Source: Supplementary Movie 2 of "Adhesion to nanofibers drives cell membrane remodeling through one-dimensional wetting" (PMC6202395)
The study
The authors infect human umbilical vein endothelial cells (HUVEC) with the bacterium Neisseria meningitidis (Nm), film the host plasma membrane near individual bacteria, and test what bacterial type IV pili and the host actin cytoskeleton contribute to its shape.

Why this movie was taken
To view membrane and F-actin together in a living cell during infection. One HUVEC expresses GFP-F (farnesylated GFP, plasma membrane marker; left panel) and LifeAct-mCherry (F-actin reporter; right panel). No drug treatment is stated. The bacteria are Nm-iRFP (near-infrared fluorescent); the red overlay in both panels is most likely this channel. Both panels show the same field, in grey. GFP-F appears to be in inverted contrast (darker means more signal), as in related figures; whether LifeAct is also inverted is not stated. Oblique illumination, single focal plane, 37 °C. Printed clock (min:s) 00:00 to 06:10, 38 frames, about 10 s apart. Scale bar 2 µm.

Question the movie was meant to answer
How are the membrane marker and the F-actin reporter distributed around bacteria on the cell over several minutes, and do the two signals correspond?

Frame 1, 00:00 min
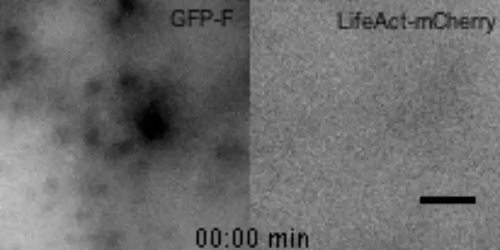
The endothelial cell presents its plasma membrane to meningococci, diplococci of roughly 1 µm per coccus that attach through type IV pili, thin retractile fibres that extend well beyond the bacterial body. GFP-F, anchored in the inner leaflet by its farnesyl lipid, reports where membrane is folded, stacked or protruding; LifeAct-mCherry binds F-actin, which normally supports the membrane as a cortex and pushes out filopodia and ruffles. In other work, adhering meningococci become surrounded by thin host membrane protrusions and reorganize cortical actin, the actin following the membrane by seconds [PMC13458072]. The question here is whether actin shapes the membrane around each bacterium, or whether membrane deforms along the pili with actin following or absent. Filming both reporters together tests whether the two coincide in place and time.

No bacterial signal is evident in this plane, though a bacterium just outside it would be missed, so this is not a proven baseline. The membrane is already uneven: GFP-F concentrates in one hazy patch about 1 µm across, a fainter one lies about 3 µm away, and submicron spots are scattered beside them. In a companion recording of the same marker, similar micron-sized patches shift and change shape before bacteria arrive, so these are probably ruffles, folds or, since farnesylated GFP also reaches internal membranes, vesicle clusters. LifeAct shows no matching focus, only a noisy signal with a shallow, broad darkening beside the main patch, so no strong actin assembly accompanies it.

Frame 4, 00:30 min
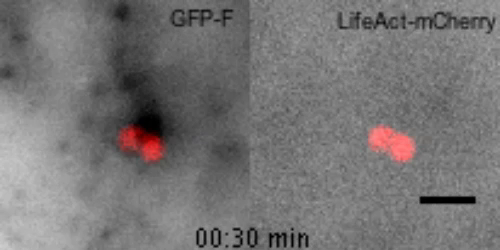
A meningococcal diplococcus now sits against the GFP-F-rich patch. Its two cocci, together nearly 2 µm long, brighten almost in place over about 20 s, with no sideways approach. That is far too fast for new iRFP synthesis, so the bacterium probably settled toward the cell, or the focus shifted to include it; the changing sharpness of the small membrane spots fits some focal change.

The membrane patch was there before the bacterium became visible, and its dense part now reaches partly beneath the cocci. The bacterium may have met a fold or vesicle cluster that was already there, or may have been attached just outside the focal plane. A more specific sign of contact is a sharp submicron membrane focus at the nearer coccus's edge, on the side away from the patch, clear at 00:20 and weaker at 00:30. It could be a first protrusion raised at the bacterial surface.

LifeAct shows no focus matching the patch or this contact. The bacterial overlay is translucent, and the actin signal beneath the cocci is no stronger than beside them, so F-actin enrichment under the bacterium is not detected either, although the weak signal could miss a thin cortex.

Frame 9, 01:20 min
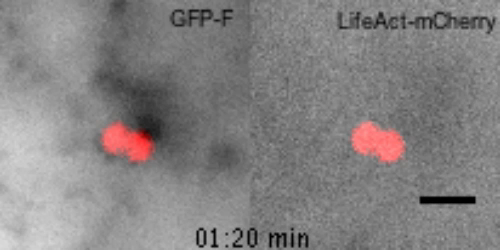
The endothelial membrane beside the meningococcus is being remodelled within tens of seconds, at two scales. From 00:30 to 01:00 the GFP-F-rich patch spreads away from the cocci into a sheet-like area 1.5 to 2 µm long, then weakens to a smaller focus partly beneath the nearer coccus. This turnover argues against a static fold and resembles a ruffle sweeping past; nothing in the movie shows that pili hold it. The late fading is less secure, since neighbouring membrane spots also blur, as a focal shift would produce.

Close to the bacterium, membrane gathers at the outer edge of the farther coccus. It is visible at 01:00, forms a dark submicron cluster at 01:10 and leaves only a faint trace at 01:20. Its small size and contact with the coccus make it a better candidate for protrusions raised along pili.

The diplococcus moves about 0.5 µm while keeping contact with the patch. Pilus retraction or drift of a tethered bacterium could explain this.

LifeAct shows no focus following either change, only the faint, broad darkening beyond the patch, so a strong local actin burst is unlikely; sparse filaments remain possible.

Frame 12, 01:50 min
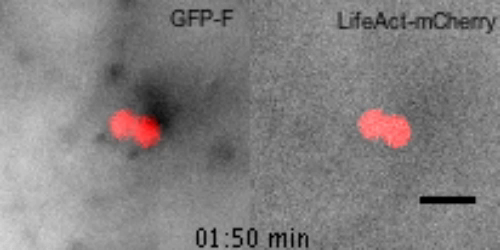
The endothelial cell now shows discrete membrane protrusions around the meningococcus. Two submicron GFP-F foci stand out by 01:40 on the side away from the patch, one by each coccus, and both persist at 01:50. The one by the farther coccus occupies the same place on the bacterium as the cluster at 01:10, so that contact probably recurs or was partly out of focus. Small, sharp foci set around the bacterial body are the form expected of membrane raised at adhesion sites.

In the last 10 s the diplococcus, the main patch and a neighbouring membrane spot all shift about 0.3 µm in the same direction. The bacterium is therefore not being drawn toward the patch: the cell surface there, or the field, moves and carries both. The two foci lag behind by about 0.2 µm, opening a narrow gap from the cocci. Flexible protrusions anchored in membrane that moved less, perhaps joined to the bacterium by pili, could produce this gap, but the pili are unlabelled.

The dense part of the patch stays in contact with the nearer coccus. LifeAct shows no foci matching the small membrane spots or the patch.

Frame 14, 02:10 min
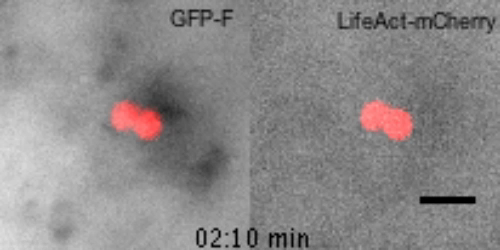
The endothelial membrane is reorganising over a wider area, with a second GFP-F accumulation building about 2.5 to 3 µm from the nearer coccus. It grows from the faint spot that has lain there since the start: this spot moves about 0.8 µm, lengthens to about 1.5 µm by 02:00, then becomes denser and broader by 02:10, when a diffuse band of membrane links it to the main patch. The patch meanwhile loses density and spreads along the bacterium's side, and less GFP-F shows through the overlay on the nearer coccus. Because the spot predates the visible bacterium, an ordinary ruffle or vesicle cluster is as likely as membrane extending along pili, which can reach this far.

Of the two protrusion-like foci on the opposite side, the one by the nearer coccus fades, while the one by the farther coccus weakens but remains. Other spots blur at the same time, so focus may contribute.

The diplococcus shifts only about 0.3 µm. LifeAct shows no focus at the new accumulation and keeps its faint, broad unevenness, so this growth lacks detectable F-actin enrichment.

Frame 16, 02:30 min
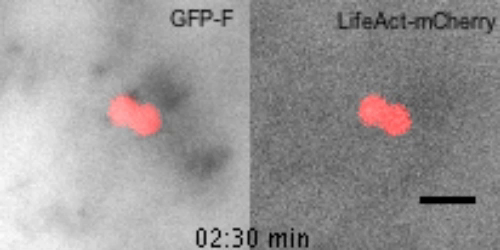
The endothelial membrane now resolves into two separate accumulations rather than one spreading sheet. The diffuse GFP-F band that joined them at 02:10 thins progressively. The distal accumulation stays about 2.6 µm from the nearer coccus, lengthening at 02:20 and then becoming fainter and more compact. The main patch weakens and draws slightly away from the nearer coccus. GFP-F fades across the whole field, however, while LifeAct does not, so much of this loss is probably focal or a change in signal level rather than disassembly.

The small contacts rearrange around the bacterium. The focus by the farther coccus's outer edge is sharp at 02:20 and weaker at 02:30, and another appears between that coccus and the main patch, strongest at 02:30. Appearance at different points on the bacterial surface within 10 s is what short protrusions making and losing adhesion would produce.

LifeAct keeps its broad, shallow darkening, 2 to 3 µm across, which now overlaps the main patch but has been in nearly the same place since the start, so it does not follow the membrane. A faint straight streak running from it may be an actin bundle if this channel is inverted. The distal accumulation and the small contacts have no counterpart.

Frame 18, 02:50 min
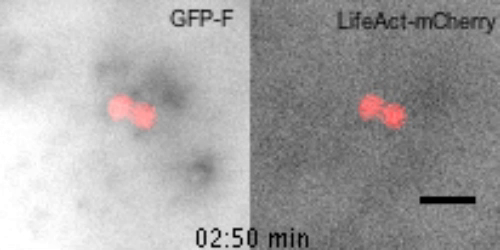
The endothelial membrane keeps its two separate accumulations while the distal one condenses. The distal GFP-F signal contracts by 02:50 from a broad patch to a dense focus under 1 µm across with a diffuse fringe, still roughly 2.8 µm from the nearer coccus. It survives after the linking band has faded, so it was not merely part of that sheet; a folded ruffle or a vesicle below the surface could look like this.

The main patch persists with a soft outline. The small focus by the farther coccus on the patch side remains detectable, weaker, and slides about 0.2 µm along the bacterium toward the cleft between the cocci. A weak focus also appears under the nearer coccus, on the side away from the patch, where one was seen at 01:40. The cocci look smaller and more separate at 02:50, most likely from focus or overlay threshold rather than division, so some GFP-F blurring may also be focal; the whole field continues to pale.

LifeAct's broad darkening beside the main patch is unchanged. It is wider than the membrane signal, and neither the condensed distal focus nor the contacts have a counterpart.

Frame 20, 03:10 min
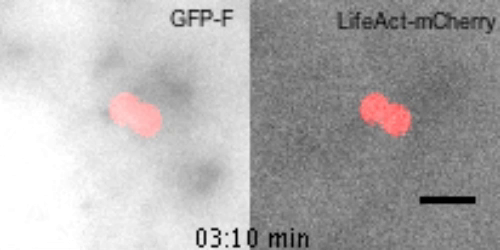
The endothelial cell keeps both membrane accumulations near the meningococcus, but they lose definition together. The distal GFP-F focus, compact at 02:50, softens by 03:10 into a haze about 1 µm across, still nearly 3 µm from the nearer coccus. The main patch also pales, and its densest part lies farther from that coccus. This paling is not specific to them: GFP-F over the whole field has fallen by roughly two thirds since 02:00, while LifeAct has not, and small membrane spots blur as the bacterial signal broadens. Focus, illumination or bleaching of GFP-F is therefore the likelier cause, and real unbunching of membrane cannot be separated from it. The regained size of the cocci supports focus or threshold, not division, as the cause of their shrinkage at 02:50.

The diplococcus and distal accumulation shift 0.2 to 0.3 µm in roughly the same direction. A pilus tether could do this, but so could slight drift. A small membrane focus at the outer edge of the farther coccus lasts through both later time points, at the place on the bacterium where one has been seen since 01:10, suggesting a lasting or recurring contact.

LifeAct retains only its broad darkening near the main patch. The distal accumulation still lacks a detectable F-actin counterpart.

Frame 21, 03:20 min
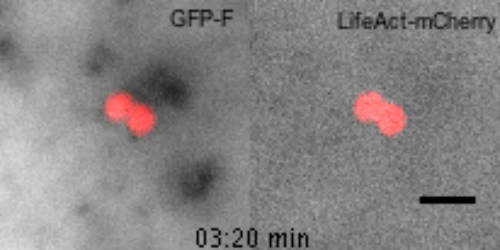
The endothelial cell still holds both membrane accumulations, so their softening at 03:10 was probably mostly optical rather than membrane unbunching. Both become denser and better defined together, but GFP-F rises across the whole field within 10 s. New membrane could not arrive everywhere that fast, so a change in focus or display scaling is likelier, and this darkening should not be read as fresh recruitment. Their survival in place, the distal one still about 3 µm from the nearer coccus, suggests membrane that stays folded or held locally.

The diplococcus, both accumulations and the small membrane spots all shift about 0.2 µm or slightly more in the same direction. This favours drift over pilus pulling, and weakens the tether reading at 03:10. A small focus reappears under the nearer coccus, where one showed at 02:50, hinting at a recurring contact.

LifeAct's vague darkening by the main patch becomes less distinct just as GFP-F there strengthens, weakening the case for matching F-actin.

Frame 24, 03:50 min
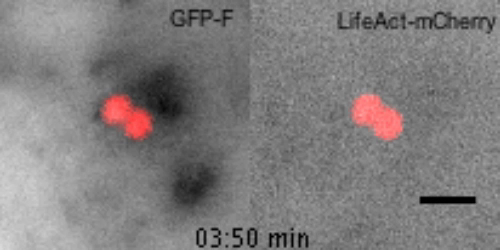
The endothelial cell keeps both membrane accumulations, and the distal one gains signal. Its GFP-F content rises by about a quarter to a third by 03:40, more than the roughly 10% rise of the surrounding field, then eases at 03:50. The main patch broadens but gains only slightly more than the field, so for it refocusing or signal level is explanation enough. Small membrane spots elsewhere fade, so the structures may also lie at different heights.

The clearer event is at the bacterial surface, where membrane contacts rearrange. A sharp focus appears in the cleft between the two cocci on the patch side at 03:30, lasts through 03:40, and is gone at 03:50, when the patch's dense part sits closer to the nearer coccus. The focus beneath the nearer coccus fades after 03:30, while the one along the farther coccus's outer edge strengthens. Short-lived protrusions adhering along pili could produce this turnover.

The distal accumulation remains about 3 µm away, so nothing indicates it is being pulled in. LifeAct stays diffuse, with no focus matching either accumulation or any contact.

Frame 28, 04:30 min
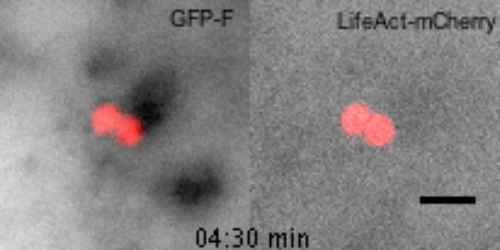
The endothelial membrane patch pulls back and then packs tightly against the meningococcus, a full cycle in about 30 s. At 04:00 the densest part of the main GFP-F patch lies about 1.6 µm from the nearer coccus's centre, leaving a pale gap. It closes to under 1 µm by 04:20, and by 04:30 the patch overlaps the coccus, with a paler tail reaching back roughly 1.5 µm. At its tip a separate sharp focus forms on the edge of the nearer coccus, visible through the translucent overlay. That focus could be a new protrusion adhering to the bacterium, while the larger patch could be a ruffle leaning onto it; pili remain unseen, so pulling by them is a guess.

The diplococcus shifts about 0.2 µm in the last 10 s while the distal accumulation moves the other way, so common drift cannot explain all the motion. That accumulation dims at 04:00, then lengthens and darkens, still about 3 µm away. A small focus holds on the farther coccus's outer edge through 04:20.

LifeAct shows no focus matching the compacted membrane, the new contact or the distal site. Strong actin assembly is therefore unlikely to accompany this compaction, although a thin cortex could be missed.

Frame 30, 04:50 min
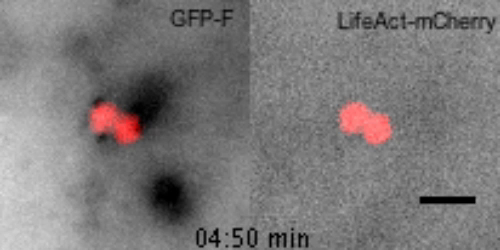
The endothelial membrane makes new discrete contacts around the meningococcus. Two sharp submicron GFP-F foci flank the farther coccus at 04:50, the one on its upper-outer side already emerging at 04:40, and the sharp focus on the nearer coccus's edge seen at 04:30 persists. Three such foci on one diplococcus at once fit protrusions raised around the bacterial body, probably along pili.

The distal accumulation proves mobile. By 04:40 its long axis points roughly toward the meningococcus; in the next 10 s its centre moves about 0.7 µm and it condenses. The diplococcus shifts only about 0.1 µm, so this is not common drift. The path runs mostly sideways, with the distance to the nearer coccus falling only from about 3 to 2.8 µm, more like a swing than reeling in. A ruffle or moving vesicle cluster would do this; a protrusion held along pili is possible but not shown.

The main patch still overlaps the nearer coccus. LifeAct shows no focus following the moving accumulation or marking the new contacts, so F-actin enrichment is not detected with either.

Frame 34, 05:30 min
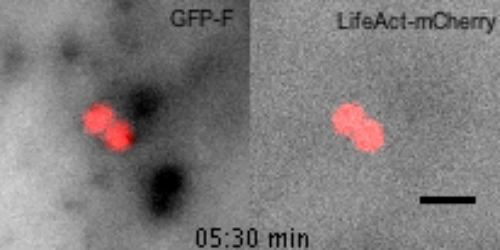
The endothelial cell keeps discrete membrane contacts on the meningococcus for tens of seconds. The focus on the upper-outer side of the farther coccus stays strong through 05:10 and is still visible, weaker, at 05:20 and 05:30; its partner on the other flank is lost by 05:00. The sharp focus on the nearer coccus's edge lasts throughout, now about a minute old, and stays on the coccus when the main patch withdraws. It is therefore attached to the bacterium rather than to the patch, as a protrusion adhering along pili would be.

The two large accumulations change partly in opposite ways. The distal one shows a second lobe away from the bacterium at 05:00 and swells to a dense mass nearly 2 µm long by 05:20, gaining about a fifth in GFP-F, then returns to its starting content at 05:30. The main patch is densest at 05:10, then loses about a quarter and draws back. Local reshaping, or tilting through focus, could each do this; the densest distal signal is also saturated.

The diplococcus pivots by roughly 15°, its nearer coccus moving about 0.4 µm and the distal spacing narrowing to 2.4 µm. LifeAct shows only its broad darkening beyond the main patch and nothing at the contacts or the distal site.

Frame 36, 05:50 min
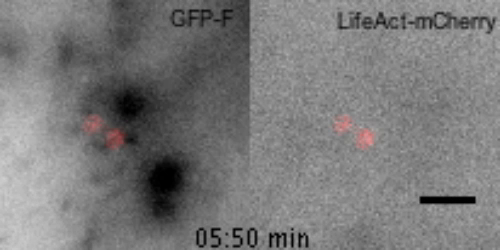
The endothelial membrane keeps both accumulations, and the distal one proves to have parts. At 05:40 its GFP-F signal resolves into two lobes about 1.1 µm apart. By 05:50 the lobe nearer the bacterium is larger and denser, while the other softens into a tail. Linked folds, two neighbouring vesicles or a tilting protrusion remain possible.

The main patch keeps its density but shifts about 0.5 µm, more than the bacterium or the small spots, so it moves partly on its own and ends slightly closer to both cocci.

The bacterial signal shrinks and dims abruptly at 05:50, as at 02:50, probably from focus or vertical movement rather than division or death. A sharp membrane focus stands clear at the nearer coccus's edge. It was visible through the translucent overlay at 05:30 and 05:40, and has held that place on the coccus for about 80 s while the main patch came and went, so this is a lasting contact. The contact on the farther coccus's upper-outer side has faded to near the limit of detection. LifeAct shows no matching focus or ring at the bacterial margin, nor at either accumulation.

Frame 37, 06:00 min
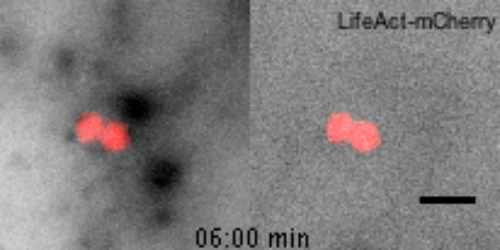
The endothelial membrane's distal accumulation loses density and splits further, while the main patch gains about a fifth, so a uniform focal change is not enough to explain it. The larger GFP-F lobe shrinks to about 1 µm, and the outer lobe, a tail at 05:50, becomes a small faint spot about 1.3 µm from it. Membrane linking the two has probably thinned or flowed away; separating vesicles or a tilting protrusion would look similar.

The larger lobe hardly moves while the main patch shifts nearly 0.3 µm, so shared drift cannot account for the change.

The cocci regain their size and brightness within 10 s, again pointing to focus or threshold rather than division or death. The membrane focus on the nearer coccus's edge, seen through the overlay, is reduced to a weak smear, so this long-lived contact is disappearing or leaving focus. A sharp focus shows instead at the farther coccus's outer edge, where contacts have come and gone since 01:10.

LifeAct shows no focus or ring at the patch, the separating lobes or this contact.

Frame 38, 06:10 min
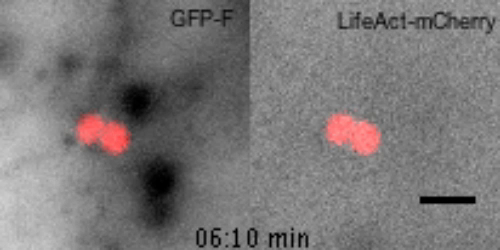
The endothelial membrane's two distal lobes join again, so their separation at 06:00 was reversible. The larger GFP-F lobe darkens while barely moving, and signal fills in toward the outer one, which returns as a broad shoulder within about 1 µm. Two independently departing vesicles now look less likely than linked folds or one flexible protrusion, though tilting through focus could contribute.

The diplococcus barely moves while the main patch shifts roughly 0.2 µm away, widening the gap. The small focus beyond the farther coccus persists slightly off its edge, whereas the contact on the nearer coccus is no longer distinct.

LifeAct again shows no matching focus. Over six minutes, small membrane foci formed, lasted and vanished around this bacterium, and larger patches moved nearby, without detectable F-actin correspondence at any of them or beneath the cocci. That suits membrane remodelling without strong local actin assembly, but the weak, noisy reporter cannot exclude sparse actin, and unlabelled pili leave their role inferred.

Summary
Meningococci attach to endothelium through type IV pili, and in other work membrane rises along these fibres while actin reorganizes seconds later [PMC13458072]. GFP-F reports membrane density and LifeAct-mCherry reports F-actin. A diplococcus comes into view by 00:30, and small, sharp membrane foci then mark its surface: beneath the nearer coccus at 00:20, at the farther coccus's outer edge from 01:00 and repeatedly to the end, in the cleft at 03:30 to 03:40, and flanking the farther coccus at 04:50. One on the nearer coccus's edge lasts from 04:30 to 05:50. These are probably protrusions raised along pili, which are unlabelled. Two larger, hazy patches, one beside the bacterium and one about 3 µm away, are already present, the second faintly, at 00:00. They spread, separate, condense, swing and partly split and rejoin. In a companion recording similar patches move before bacteria arrive, so they may be ordinary ruffles or vesicle clusters. GFP-F falls across the whole field between 02:00 and 03:10 and recovers within 10 s, so changes over that stretch are partly optical.

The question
Largely yes, for this bacterium. Membrane concentrates as discrete submicron foci around the cocci (01:40, 03:30, 04:50, 05:50) and as two larger patches that may be unrelated to it (02:10, 03:20, 06:10). F-actin stays diffuse. The overlay is translucent, and LifeAct beneath the cocci matches its surroundings to within about 1 to 2%. Aligning frames on the bacterium brings out the membrane foci, yet the strongest of them have no LifeAct counterpart. LifeAct does contain a broad darkening, 2 to 3 µm across, near the main patch, but it stays in nearly the same place from the start while the patch moves. The signals therefore show no detectable correspondence. A faint straight streak around 02:20 may be an actin bundle, but no strong actin structure proves the reporter's sensitivity, so sparse or cortical actin cannot be excluded. Only one bacterium is followed, and causation is not tested.

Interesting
1. The small contacts differ greatly in lifetime. The cleft focus lasts 10 to 20 s, the one on the nearer coccus about 80 s, staying on the coccus when the main patch withdraws. Pilus turnover could set these times: in companion recordings, foci around wild-type bacteria rearrange within 10 s while those around the retraction-deficient pilT mutant hardly change. Confidence is moderate to high for the lifetimes, low for the cause here. Test with labelled pili and fast imaging, comparing wild type with pilT over minutes.

2. The bacterium and distal accumulation come closer mainly in one step, from 3.0 µm at 04:40 to about 2.4 µm at 05:00, then hold near 2.3 µm. Pilus retraction could pull them together, but the accumulation swings and the bacterium shifts in the same interval. Confidence in reeling is low. Test by tracking against fixed landmarks with labelled pili.

3. The two large patches can change independently: between 05:10 and 05:20 the distal one swells slightly while the main one shrinks, and at 06:00 the reverse happens. Membrane might be exchanged, or each may be reshaped or tilt through focus. Confidence is moderate for the changes, low for exchange. Photoactivating a membrane marker at one patch, with volume imaging and bacterium-free controls, would decide this.

